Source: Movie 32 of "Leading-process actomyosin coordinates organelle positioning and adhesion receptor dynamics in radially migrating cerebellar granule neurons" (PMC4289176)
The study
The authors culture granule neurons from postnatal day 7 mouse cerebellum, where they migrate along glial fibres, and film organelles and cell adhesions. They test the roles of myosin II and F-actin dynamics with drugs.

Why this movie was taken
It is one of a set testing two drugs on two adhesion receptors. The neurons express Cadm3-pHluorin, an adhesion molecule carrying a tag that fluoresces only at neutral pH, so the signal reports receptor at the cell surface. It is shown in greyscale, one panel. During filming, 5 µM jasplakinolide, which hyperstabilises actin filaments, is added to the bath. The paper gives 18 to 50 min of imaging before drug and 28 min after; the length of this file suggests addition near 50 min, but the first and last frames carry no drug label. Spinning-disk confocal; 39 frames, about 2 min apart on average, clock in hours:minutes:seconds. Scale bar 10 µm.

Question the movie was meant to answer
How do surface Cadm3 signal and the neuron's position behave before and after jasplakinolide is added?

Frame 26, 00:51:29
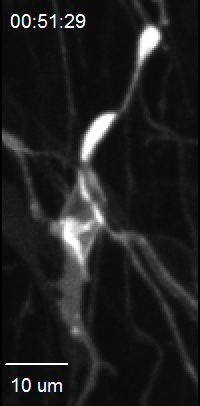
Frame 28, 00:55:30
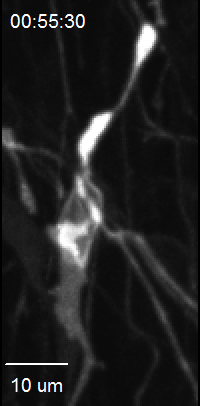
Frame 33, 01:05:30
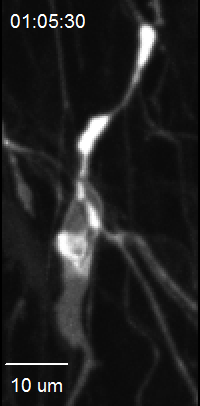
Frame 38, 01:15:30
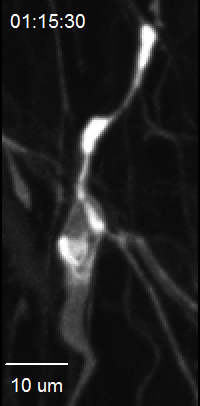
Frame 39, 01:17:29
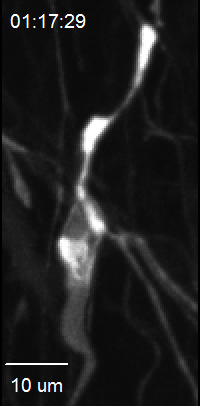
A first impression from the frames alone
The cell body seems to straddle the crossing neurite, leaving a side lobe caught on the far side. Seen: after the large step, the receptor-poor cell body is a triangle on one side of the bright strip, while a thin-walled loop lies on the other side and joins the waist. The strip shows two offset segments meeting near this fork. Over the next 26 minutes the loop narrows to a smooth crescent but does not vanish. The notes describe a waist and a gripped neurite, but not this second compartment. Inference: the soma may have flowed around an obstacle held by Cadm3, so that clearing the rear requires pulling a trapped lobe past it. This would make the contact a physical obstacle as well as a foothold. A separate neurite or membrane fold lying beside the soma would look similar.

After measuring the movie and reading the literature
Cell body moves astride a crossing fibre
In two films, a crawling young neuron moves across a neighbouring fibre so that its cell body shows on both sides of the bright contact line and a rear pouch of about 2-4 micrometres remains on the far side, but the flattened images cannot show that the pouch is caught, and in one of these films an earlier pouch behind a fainter fibre cleared within about eight minutes before any drug.

Whether the loop is trapped cannot be tested in this film, and the one related test I could run came out against it. What is seen is narrower: in 2 of 2 granule neurons whose cell body crosses a bright labelled neurite, soma lies on both sides of the contact line, and a rear part stays on the far side.

In this movie a Cadm3-bright strip marks where another neurite overlaps the neuron. After frame 26 there is a receptor-poor triangle on one side and a thin-walled loop on the other. The loop's interior (62-84) is close to the triangle and above the empty gaps beside the neck early in the film, which fall to 15-28, or 27-50 where narrow. The reader's timing needs correcting: the body is on both sides from frame 23, mostly right, and reverses between frames 25 and 26, from 11.9 left and 17.3 right to 21.2 and 10.3 square micrometres. The loop is thus the last part of a body that has mostly crossed. Its edge stays near 2.9 micrometres from the strip, then shrinks to 1.6 by frame 39, when no separate wall remains.

Movie 31 repeats this before drug by the authors' labels. Four other movies, all frames viewed, contain no comparable crossing, so they neither support nor refute it.

One cell crossing a line-like contact is likely. Engagement with the neurite is plausible: the strip's end shifts 1.9 micrometres while the fibre junction moves 0.3, though the strip may have grown. Trapping is weak. Also in Movie 31, undrugged, the rear part behind a fainter line shrinks from 7.0 to 1.6 micrometres in about 8 min, and a second bright contact ends at the soma's edge without dividing it. In Movie 32 most of the loop's life is probably under jasplakinolide, which halts movement; the authors' figure labels 51:29 pretreatment, but the clock gap and the 28 min post-drug period suggest drug near 49:30. A soma sliding over or under the fibre gives the same flattened picture; stacks were 13 sections over 10 micrometres.

The paper prints these frames and says somata slide past adhesions; Figs 8, 10 and S4 do not show a two-sided soma. Nuclei deforming round slender obstacles are known in fibroblasts (PMC9376816). What remains new is a small descriptive case in two neurons. The original z-stack would decide it.

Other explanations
1. Undivided soma wholly above or below the neurite, with the contact line overlaid in projection: about 60%, compatible with 'astride'. For: stacks of 13 sections over 10 um; smooth ovoid outline in frames 24-25 and Movie 31 frames 5-8. Against: the two parts narrow separately after crossing. Not testable here.
2. Soma grooved or split around the neurite: about 30%. For: strip-end shift, separate narrowing. Against: no depth view, no notch.
3. Loop belongs to another neurite or cell: about 10%. For: several fibres fan out at lower right; a thin neurite arc lies right of the neck in early frames. Against: loop interior is soma-like, and it appears where soma was one frame earlier.
4. Drug artefact: under 10% for formation (flanks at frames 23-25; Movie 31 pretreatment); about 70% that drug contributes to persistence. Drug time is itself uncertain: Fig 9D checks:29 pretreatment, but the only long clock gap is 48:26-51:29 and 28 min before the end is 49:29.
5. Imaging artefact: under 5%. The right-hand background registers within about 0.3 px at most tested frames, with x outliers of 1.7-4.3 px at frames 11, 26, 29, 33 and 39; other crops give up to about 8 px because neurites move.

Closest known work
Nearest opened, same system: PMC4289176 (source): same cells, soma sliding past Cadm3 contacts, same frames printed. Left as new: only the description of soma on both sides of a crossing contact with a rear remainder (2 of 2 such somata).
Nearest opened, same idea: PMC9376816 (passages): nuclei pass slender posts and collagen fibres by local invagination; lamin-null nuclei entangle. Differs in cell type, obstacle, nuclear marker, no Cadm3.
PMC5331215 (passages opened): granule neuron actin, drebrin, JAM-C; no crossing event in passages found.
PMC7080992 (passages opened): review of nuclei squeezing through tissue; no straddled fibre found.
PMC7265309 (abstract only): dendritic cells retract competing protrusions to avoid entanglement.
PMC3062553 (abstract only): endocytosis releases adhesions near the neuronal soma.

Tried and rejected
Against the reading: the rear part behind a fainter line in Movie 31 cleared before drug; Movie 31's second bright neurite, on the leading process, became a plaque at the soma's edge without dividing it; the soma in Movie 32 passed its broad upper plaque with no side lobe; somata in Movies 25 and 27 passed adhesions with no lobe.
Failed methods: darkest point as nuclear proxy was unstable; row-by-row neurite peaks were too numerous in doubled pixels; fixed-threshold lobe width in Movie 31 failed as signal dimmed, replaced by half-height edges. The strip-lower-end segment merges with the plaque at frame 26, so only its rightmost pixel is used. In Movie 31 the lobe edge is 3.3-4.3 um at frames 10-12, 3.65-3.97 at 13-24, showing no late narrowing as in Movie 32. Empty-gap idea rejected against early gaps.

